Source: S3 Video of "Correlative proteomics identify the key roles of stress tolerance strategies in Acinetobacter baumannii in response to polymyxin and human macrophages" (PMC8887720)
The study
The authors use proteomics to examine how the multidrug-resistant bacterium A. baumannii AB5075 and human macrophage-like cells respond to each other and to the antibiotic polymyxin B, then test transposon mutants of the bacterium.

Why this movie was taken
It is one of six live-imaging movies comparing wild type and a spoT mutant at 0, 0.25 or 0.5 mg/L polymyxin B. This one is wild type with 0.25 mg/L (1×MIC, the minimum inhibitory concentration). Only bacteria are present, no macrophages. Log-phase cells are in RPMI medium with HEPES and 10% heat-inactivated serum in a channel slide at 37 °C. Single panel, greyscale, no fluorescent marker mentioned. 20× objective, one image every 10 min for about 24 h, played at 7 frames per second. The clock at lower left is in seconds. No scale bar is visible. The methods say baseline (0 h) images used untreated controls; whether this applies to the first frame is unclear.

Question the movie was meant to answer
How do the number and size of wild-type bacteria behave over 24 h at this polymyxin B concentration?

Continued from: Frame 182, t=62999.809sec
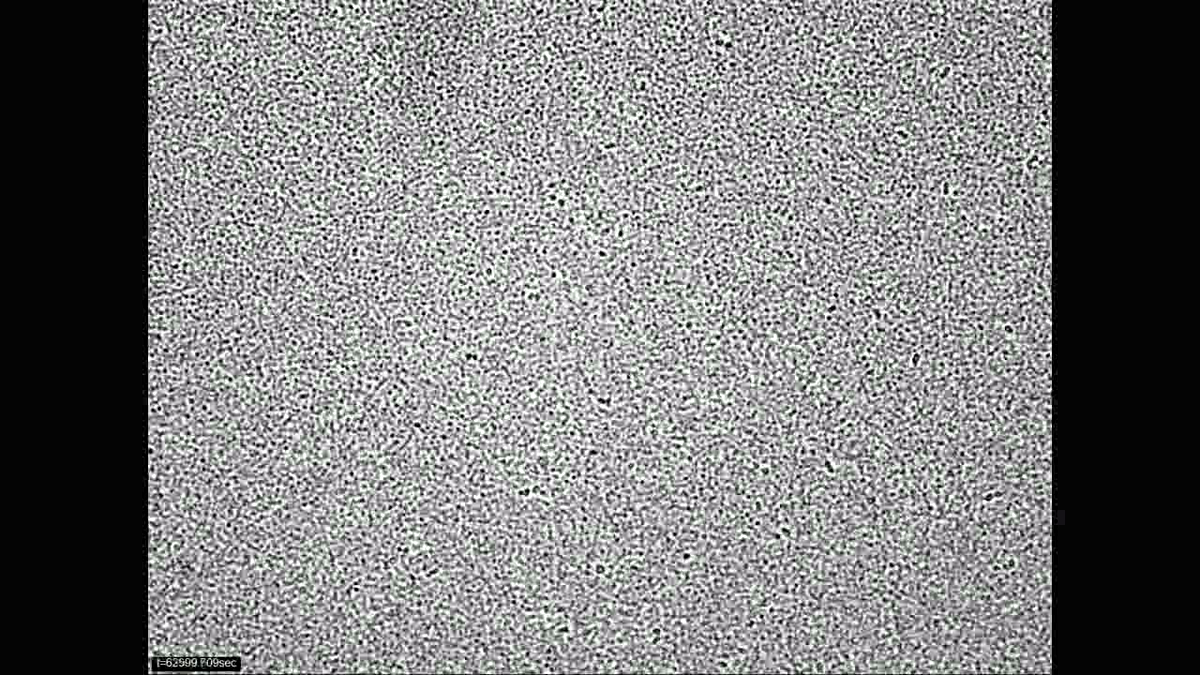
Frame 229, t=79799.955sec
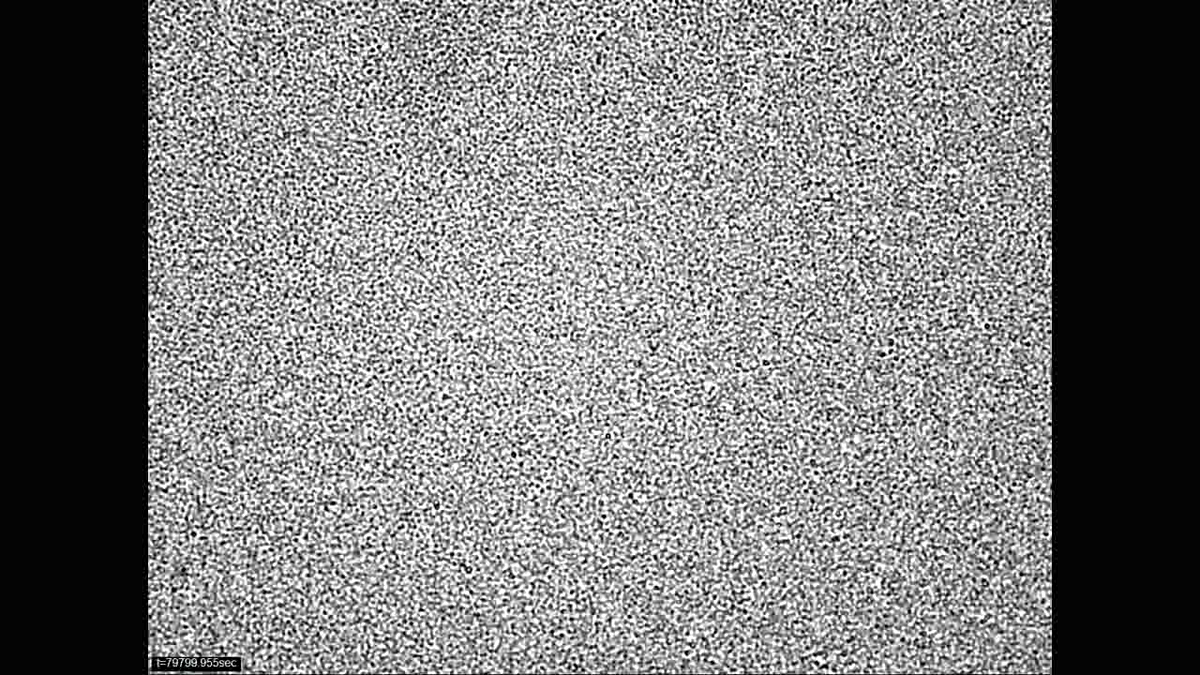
The bacteria have filled the layer and are now probably close to a plateau, more than 22 hours into polymyxin B exposure. Compared with 63,000 s the carpet is slightly finer and more even, which could mean some further division or settling. From about 75,600 to 79,800 s, however, it shows no clear change beyond flicker in contrast. Exhausted nutrients and rising (p)ppGpp would be expected to slow growth at this density, but births matched by losses would look the same.

The drug has caused no visible late collapse: no clearings open and no pale ghosts spread. Killing without lysis could still be hidden, because overlapping cells now produce much of this dark-and-bright texture, so neither cell number nor cell size can be read from it.

The larger dark and two-lobed bodies are scarcer than at 63,000 s. They may have separated into daughters, drifted away or been masked by crowding. Either way, swollen or undivided cells do not visibly accumulate, so a general division block remains unlikely.

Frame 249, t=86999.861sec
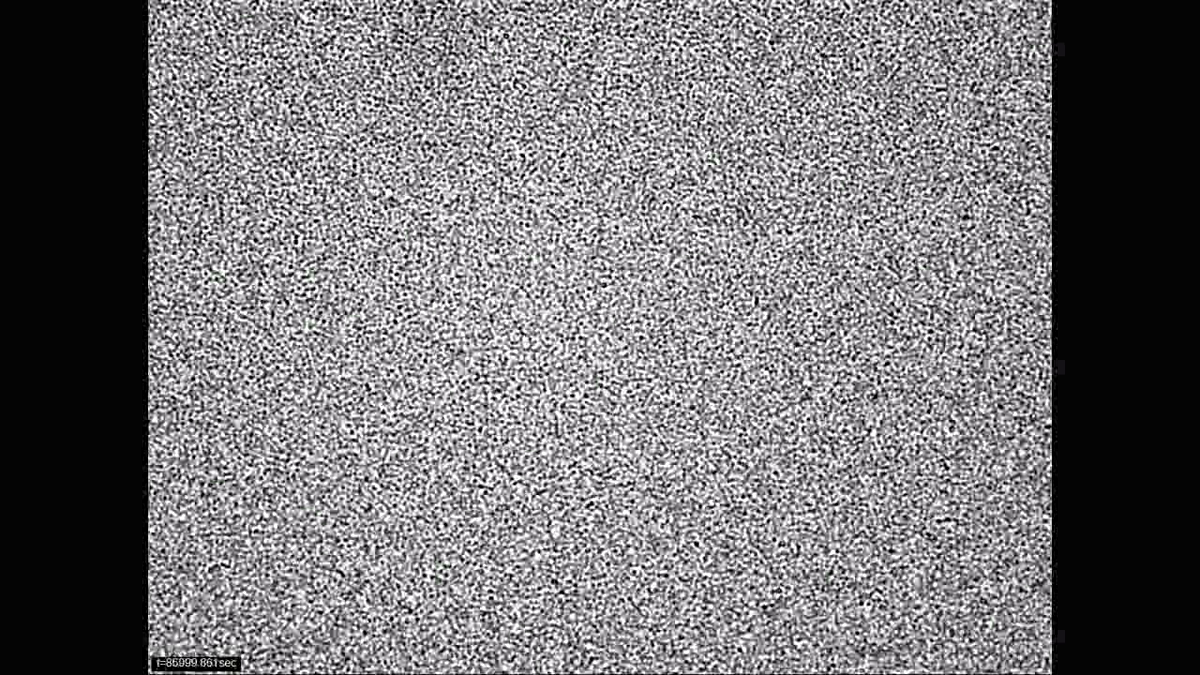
The bacteria end the day as a full, apparently stable layer: from 79,800 to 87,000 s, just over 24 hours in, the crowd shows no lasting change beyond flicker from compression. A plateau remains the best reading, probably because nutrients are depleted, though births matched by deaths would look the same. No clearings open and no ghosts spread, so polymyxin B has caused no visible late collapse. Dead but unlysed cells could be hidden here.

Over the whole movie, the number in view stayed flat for about 8.5 hours at 1×MIC, and then a dense front filled the field within about 40 minutes. The bacteria therefore escaped the drug, but the time of arrival is not the time growth resumed, because the cells had probably multiplied elsewhere in the channel. Drug loss, envelope adaptation or outgrowth of tolerant survivors could each explain the escape, and this movie alone cannot separate them. Cells became more compact within the first three hours and kept that size as individuals, but the final fine texture is overlapping cells and optics, so it gives neither their final size nor a count. Large or undivided forms no longer stand out, though crowding could mask them.

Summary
Polymyxin B binds lipid A in the outer membrane and opens the envelope, so *A. baumannii* expands only if division outpaces killing. About 600 log-phase cells lengthen slightly in the first 40 to 50 minutes without increasing in number, then become compact, about a fifth shorter, by roughly 10,000 s. One attached, pinched cell neither grows nor separates for two hours. There is no wave of lysis: the pale cells at 1200 s form a gradient across the field and darken again, as a focus tilt would give.

Number in view stays at about 550 to 780 until 30,600 s. From about 20,400 s some cells form chains, most numerous near 26,400 s. The chains drift one way, then reverse near 30,000 s. At 31,200 s a dense front enters in the new drift direction, moves nearly a third of the field every ten minutes and fills it by 33,600 s. Division in place cannot be that fast, so flow probably carried in cells that had multiplied elsewhere. The layer thickens slowly until about 65,000 s and then looks stable to 87,000 s.

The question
The movie answers this partly. Number in view is flat for about 8.5 hours, rises to about 4500 as the front passes, and ends as a full layer too crowded to count. It gives no growth rate, because cells enter and leave the view.

Cells are shorter by about 10,000 s and then keep that size: individuals at 37,800 and 42,000 s match those at 19,800 s. After about 55,000 s overlap prevents sizing.

The companion untreated wild type passes 5000 cells in view within two hours, so the drug causes most of the delay. The companion *spoT* mutant stays sparse, with a few clusters, for 24 hours at the same dose, although without drug it becomes crowded. This suggests that SpoT helps the escape, but each condition is a single movie.

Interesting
1. The crowd arrives as a moving front after the drift reverses. Transport of cells grown elsewhere explains this best; surface motility could add to it. I am confident of the front, and moderately so of flow. Tracer beads, a flow-free chamber and timed viable counts would separate these.

2. Cells become compact within three hours, long before crowding. Polymyxin B is known to raise (p)ppGpp in this species [PMC12742793], so restrained elongation is possible, but rods tipping upright could also explain it. Untreated cells in their own movie start about as short as these become, which adds caution. My confidence is moderate to low. Membrane-stained cells held flat, with (p)ppGpp measured with and without drug, would test this.

3. Chains appear hours before the front and enrich its rim. They could be survivors with slowed septation, and this strain is known to form multiple septa and to yield colistin-resistant cells lacking lipooligosaccharide [PMC8545086]. In the companion movie at twice this dose, larger chains also precede crowding. My confidence is moderate that they are growing cells, and low that they are mutants. Septum stains, lipid A analysis and MIC tests on cells recovered from the front would show which.

